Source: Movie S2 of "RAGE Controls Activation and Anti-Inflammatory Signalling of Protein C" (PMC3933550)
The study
The authors use intravital microscopy of cremaster muscle venules in anaesthetised wild-type and RAGE-/- mice, inflamed by surgery or by TNFα, to test how protein C and activated protein C (aPC) act on leukocyte recruitment and whether the receptor RAGE is involved.

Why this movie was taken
It is the example of a wild-type mouse given aPC (24 µg/kg/h for 3 h) with TNFα inflammation (500 ng into the scrotum, 3 h before imaging); companion movies show a saline-treated wild-type mouse and RAGE-/- mice. Single greyscale panel, CCD camera with a 40x saline immersion objective; no fluorescent marker is described. The caption says the vessel is a venule 27 µm in diameter; there is no scale bar. The printed clock runs from 13:07:02:80 to 13:07:24:60, about 22 s, apparently real time. The paper counts a leukocyte as adherent if it stays in place for more than 30 s, longer than this clip.

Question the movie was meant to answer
How do leukocytes behave in the TNFα-stimulated venule of an aPC-treated wild-type mouse, and how many stay attached to its wall?

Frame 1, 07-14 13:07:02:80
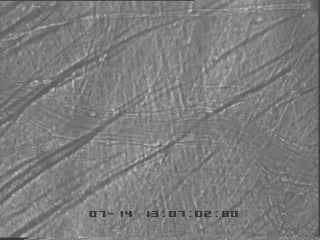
The venule crosses the cremaster as a gently curving tube, its endothelium forming two fine parallel lines between striated muscle fibres; with no label, contrast comes from refraction and absorption. Post-capillary venules are where leukocytes usually leave the blood. In TNFα-inflamed venules generally, endothelium displays P- and E-selectin, which catch leukocytes and let them roll, while chemokines activate their β2 integrins (LFA-1, Mac-1) to bind ICAM-1 and, on neutrophils, Mac-1 to bind RAGE. Rolling slows, cells arrest, and some crawl out. Three hours of TNFα should have established this machinery; the experiment asks whether aPC given over the same period weakens the hold on the wall, perhaps by interfering with integrin or RAGE binding.

At this moment the vessel appears perfused: the lumen carries fine lengthwise streaks, as expected of red cells passing too fast to resolve. The endothelium is largely bare, without the rows of round cells expected in a strongly adhesive venule; only one or two small bright bodies touch the upper wall, and they could be leukocytes or wall structures. A few round, refractile cells lie in the tissue just below the venule, possibly leukocytes that emigrated earlier. One frame cannot separate rolling from arrest, so adhesion remains open.

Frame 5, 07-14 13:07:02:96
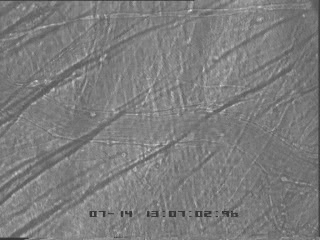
Blood keeps moving through the venule: over 0.16 s the lengthwise streaks in the lumen fade and rearrange while the endothelial lines hold their course. That fits red cells replaced between exposures; at about 1 mm/s, plausible for a venule this size, they would travel some 160 µm in this time. The flow direction cannot be read.

The small bright body on the upper wall stays put, but this does not establish firm adhesion. Leukocytes rolling on selectins in TNFα-treated venules typically creep at a few µm/s, so one would shift by less than 1 µm here. The earlier count missed another rounded, refractile body at the lower wall, where a thin side branch seems to join; it is also stationary, and may be a leukocyte or part of the junction. A faint speck now visible inside the lumen near the lower wall could be a passing leukocyte, but one sighting is not enough to say.

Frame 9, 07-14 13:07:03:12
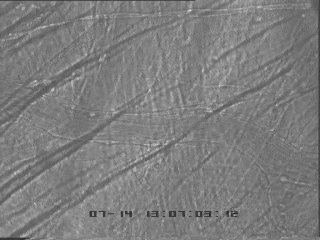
A leukocyte is moving along the venule: the speck seen just inside the lower wall has travelled about 13 µm in 0.16 s, roughly 80 µm/s, away from the side-branch end. That gives the flow direction, from the side branch toward the opposite end. In other cremaster venules blood runs at 1-2 mm/s along the centreline (PMC3102115, PMC3203087), and a cell carried freely near the wall would go at several hundred µm/s. A cell this slow is therefore probably braked by brief selectin bonds, an early, loose form of rolling. Its speed over a single short step cannot exclude a slow plasma stream near the wall.

The lengthwise streaks rearrange again, as expected if red cells keep streaming past faster than the camera can resolve. The bodies on the upper wall and beside the side branch stay in place, which still cannot separate arrest from slow rolling or fixed wall structure. The round cells in the tissue also persist. A loosely tethered cell is what selectins alone can produce; nothing here yet shows whether aPC has altered integrin-dependent adhesion.

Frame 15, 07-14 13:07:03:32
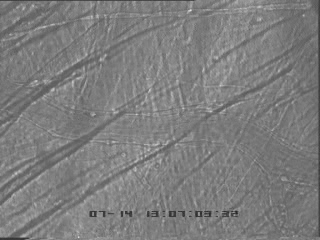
The leukocyte near the lower wall brakes: over 0.2 s it advances only about 6 µm, so its speed falls from roughly 80 to about 30 µm/s. Free flow would not slow a cell like this in a straight, unobstructed vessel, whereas selectin bonds that form and break make rolling jerky, so this strengthens the reading of a tethered leukocyte. Rolling of about 33 µm/s on P-selectin has been measured in surgically exposed cremaster venules (PMC3102115), a similar pace. It has not arrested.

The small body just inside the upper wall has now held its place for about 0.5 s, so fast, loosely tethered rolling is unlikely for it. Creeping on selectins, integrin-mediated arrest and a fixed wall feature all remain possible. Scaled against the 27 µm venule, this body and the round ones in the tissue measure only about 4-5 µm, small for a mouse leukocyte (about 7 µm or more), so my earlier readings of them as leukocytes should be held more loosely.

The wall is sparse but the capture step is evidently working on at least one cell; only the saline-treated comparison could say whether aPC reduces what follows.

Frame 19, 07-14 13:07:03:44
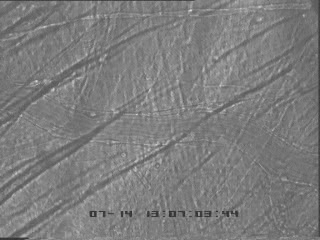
The rolling leukocyte slows further, gaining only about 2 µm in 0.12 s, roughly 15 µm/s, a short way downstream of where the muscle band meets the upper wall. Stop-and-go motion of this kind is expected when a few selectin bonds carry the load; it could now settle or be pulled free again, and these few frames do not show which. Red cells keep streaming past it, since the fine streaks in the lumen go on changing.

A pale patch about 6-7 µm across lies just inside the lower wall where a dark muscle band crosses. It persists with no displacement, so it is not a cell carried in the blood. It could be a leukocyte held by integrins, or tissue seen through the vessel.

The bodies on the upper wall and beside the side branch also hold position. About 0.6 s of viewing still cannot separate very slow rolling from arrest for these, or show any aPC effect.

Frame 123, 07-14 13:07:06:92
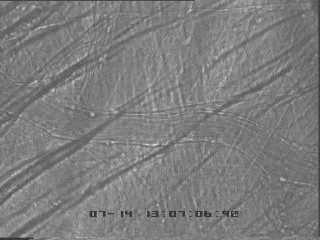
Leukocytes are rolling through this venule at two very different paces. The cell followed earlier is pulled free again and runs about 70 µm downstream in 1.2 s, near 60 µm/s, before it is lost in the lumen; another passes out at the downstream end at about 75 µm/s, and two more enter upstream toward the end of this interval. Such fast, jerky travel fits selectin tethers with little integrin help. Other round cells, about the size of leukocytes, creep along the downstream half of the venule at about 1-6 µm/s; one covers roughly 20 µm in these 3.5 s. In TNFα-treated cremaster venules such slow rolling depends on E-selectin together with LFA-1 and Mac-1 (PMC4411303), so part of the integrin machinery probably still works in this aPC-treated mouse.

The body on the upper endothelium is different: it shifts by less than 1 µm, so slow rolling can be set aside. If it is a leukocyte, integrins are probably holding it; at only 4-5 µm it could equally be a fixed wall feature. The body beside the side branch moves by about 1 µm at most. Neither meets the paper's 30 s criterion for adhesion.

The pale patch at the muscle crossing changes texture when the focus shifts, so tissue seen through the vessel seems likelier than a held cell.

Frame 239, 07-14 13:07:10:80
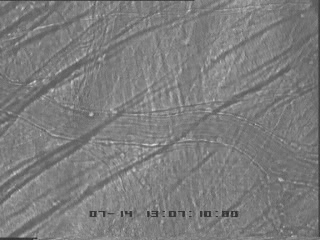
A leukocyte shows how close rolling can come to arrest. It rolls down the venule at about 50 µm/s, then brakes at the lower wall to about 15 µm/s for 0.8 s, next to a rounded body already held there, and is pulled on again at 35-40 µm/s. Selectin bonds probably caught it, but integrins did not lock it before shear carried it off, as weak integrin activation or too short a contact would allow. Another cell crosses nearer the upper side at about 95 µm/s without stopping. Three or four slow rollers continue downstream at about 1-4 µm/s, so cells are being held at intermediate strength too.

The endothelium holds more stationary bodies than I credited. The rounded one on the lower wall, 6-7 µm across and of leukocyte size, stays while the roller passes it. Another about 5 µm across sits just upstream of the dark muscle crossing and keeps within 1 µm of its place, as does the pale patch at the crossing. If these are leukocytes, integrins probably hold them; an endothelial bulge could look the same. The upper-wall body does not move.

Attachment is therefore low rather than absent, while capture and rolling are clearly active; aPC's part remains untested without the saline comparison.

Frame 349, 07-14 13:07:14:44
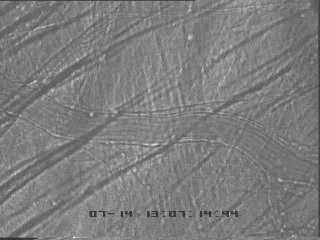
The leukocyte that braked at the lower wall has not been recruited: in the first 1.5 s it runs on for about 80 µm, at roughly 50 µm/s, and leaves the visible venule. The slow rollers hold on better. One near mid-lumen in this view, so probably on the near or far wall, gains about 15 µm in 3.6 s (4 µm/s), another by the lower wall about 5-6 µm (1.5 µm/s), and a third reaches the downstream end of view. Near the side branch a further rounded cell creeps in from upstream along the lower wall at about 1.5-2 µm/s. Such slow rollers would usually be the candidates for integrin arrest, but none is seen to stop here.

Above the venule, in the tissue, a bright body 4-5 µm across brightens beside a narrow curved strand and starts to slide away, about 6 µm by now and gathering speed to 3-4 µm/s. It could be a cell released in a capillary, or one drifting in the overlying fluid. It is outside the venule, so it does not count as recruitment to this endothelium.

The bodies just upstream of the muscle crossing, on the upper wall and on the lower wall all keep their places. The one beside the side branch has crept 2-3 µm downstream since the start, far slower than rolling; if it is a leukocyte, it may be crawling.

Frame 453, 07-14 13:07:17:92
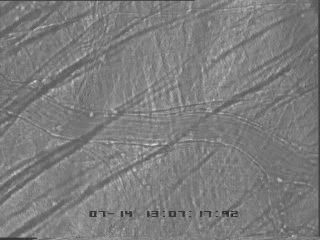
Slow rolling continues on a wall that gains few cells. The leukocyte seen over mid-lumen moves about 10 µm in 3.5 s and the one inside the lower wall about 5 µm (1.5 µm/s), both downstream; near the side branch the cell creeping along the lower wall advances at a similar 1.5 µm/s. At these speeds, selectin rolling slowed by partly active β2 integrins is the likely mechanism, going by other TNFα-treated cremaster venules (PMC4411303). No fast roller can be followed with confidence.

The rounded body 6-7 µm across inside the lower wall, downstream of the crossing muscle band, is faint but was already there before this interval, so it is not a new arrival. It has held within about 1 µm, which fits integrin-held arrest or an endothelial bulge. The body just upstream of the crossing and the upper-wall body have not moved either. At the upstream end of the visible venule another round body becomes clear in the lumen and stops shifting, possibly a cell settling.

The bright body in the tissue above the venule has not vanished: it has dimmed and slid some 22 µm obliquely across the muscle fibres, now at about 10 µm/s. Steady acceleration in a smooth path fits drift in fluid, or a cell let go in a capillary, rather than active migration.

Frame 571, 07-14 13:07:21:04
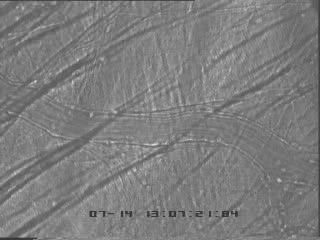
Some leukocytes roll slowly while others hold still, side by side in the same venule. The printed clock reads 21:84, so 3.9 s have passed. In that time one cell over mid-lumen creeps about 17 µm downstream (4 µm/s), and a ring-shaped cell about 7 µm across inside the lower wall only about 5 µm (1.3 µm/s). The cell on the lower wall near the side branch also keeps advancing, at about 2 µm/s. Different numbers of selectin and integrin bonds per cell would give such a spread.

The rounded body on the lower wall downstream of the muscle crossing stays within about 1 µm, so it is not rolling. If it is a leukocyte, integrins probably hold it, though a bulging endothelial cell remains possible. The round body at the upstream end of view has likewise held its place, and the bodies by the muscle crossing and on the upper wall have held for about 19 s, short of the 30 s criterion. No slow roller is seen to arrest and no held body lets go.

The bright body that was sliding through the tissue above leaves the field during this interval. The luminal streaks still vary, consistent with red-cell flow. Whether aPC keeps the number of held cells low needs the saline comparison.

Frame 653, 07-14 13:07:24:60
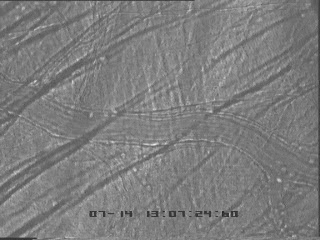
The clip ends with few held bodies and with leukocytes still rolling slowly. In these last 2.8 s one cell creeps about 7 µm downstream and another inside the lower wall about 5 µm, 2-3 µm/s, while no fast roller passes. The upper-wall body has now stayed in place for about 22 s. The rounded body on the lower wall holds too, and so does the one at the upstream end. If these are leukocytes, integrins are probably holding them against shear, but none reaches 30 s and some may be wall structures. The body beside the side branch has crept some 3-4 µm since the start, about 0.2 µm/s, slow enough for crawling.

The mixture of behaviours matters. Selectins still capture cells in this aPC-treated mouse, since several roll, and the slowest rollers suggest that some β2 integrin is engaged. What is scarce is the last step, from rolling to firm arrest: no cell was seen to complete it beyond doubt. That pattern would fit weaker integrin or Mac-1-RAGE binding under aPC. Yet rolling without arrest over 22 s is also common in inflamed venules, because cells often roll for longer before they stop. The saline comparison must test the cause.

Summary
TNFα makes venular endothelium express selectins, which let leukocytes roll, and chemokines, which activate the β2 integrins that arrest them; this is known from other work. Here leukocytes rolled but few were held. All moving cells travelled one way, from the side-branch end toward the opposite end, which gives the flow direction. Four passed fast: one, first seen at 02:96, braked from about 80 to 15 µm/s and was pulled free again by about 04:60; another left the downstream end at about 75 µm/s; a third crossed at about 95 µm/s; and a fourth rolled at about 50 µm/s, slowed to 15 µm/s at the lower wall around 09:00 and left by about 12:20. Five others crept at about 1-4 µm/s on average, two of them still visible at the end. Meanwhile one small body on the upper wall stayed in place from 02:80 to 24:60, and a few rounded bodies on or near the lower wall also held. The body beside the side branch crept 3-4 µm. If these are leukocytes, integrins probably hold them. A bright body in the tissue above the venule slid away and left the field; it was not part of recruitment here.

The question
Partly. In this aPC-treated venule leukocytes are captured and roll, fast or slowly, while roughly two to six bodies are held or nearly so, and some of those may be endothelial features. Using the 27 µm diameter as a scale, about 290 µm of vessel is visible, so this is roughly 80-250 per mm² of wall. Cells on the near and far walls could be missed, so it is no strict ceiling. No body can meet the 30 s criterion, so the adherent count is unproven. In the companion saline-treated movie many more round bodies crowd the venule wall and the tissue around it, which fits reduced adhesion under aPC. But that is one vessel per group, the saline field is much less clear, and neither the size of the effect nor RAGE's part can be read from this movie. RAGE-/- mice are known to show less TNFα-induced adhesion (PMC3203087).

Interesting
1. Selectin capture seems to survive aPC while arrest is rare: a cell that braked beside a held body for 0.8 s was carried off. Slow rolling in TNFα-treated cremaster venules needs E-selectin and β2 integrins (PMC4411303), so cells creeping at 1-4 µm/s argue against a complete integrin block. Rolling: fairly sure; mechanism: low confidence. Test: compare rolling flux, speed and arrest frequency in saline and aPC mice, with E-selectin, LFA-1 or Mac-1 blocked.

2. The body beside the side branch moves steadily, 3-4 µm along the wall in about 20 s, while the wall around it does not. A leukocyte crawling on Mac-1 could do this, at about 0.2 µm/s. Displacement: fairly sure; identity: low confidence. Test: film for minutes with Ly6G labelling, with and without Mac-1 blockade.

3. The tissue shifts slightly about every 0.6 s, roughly 105 per minute, which fits breathing in an anaesthetised mouse. Regularity: fairly sure; cause: moderately. The repeated half-second loss of fine detail has a different rhythm and probably comes from video compression, so fading bodies need not be changing. Test: record respiration and ECG alongside the movie.

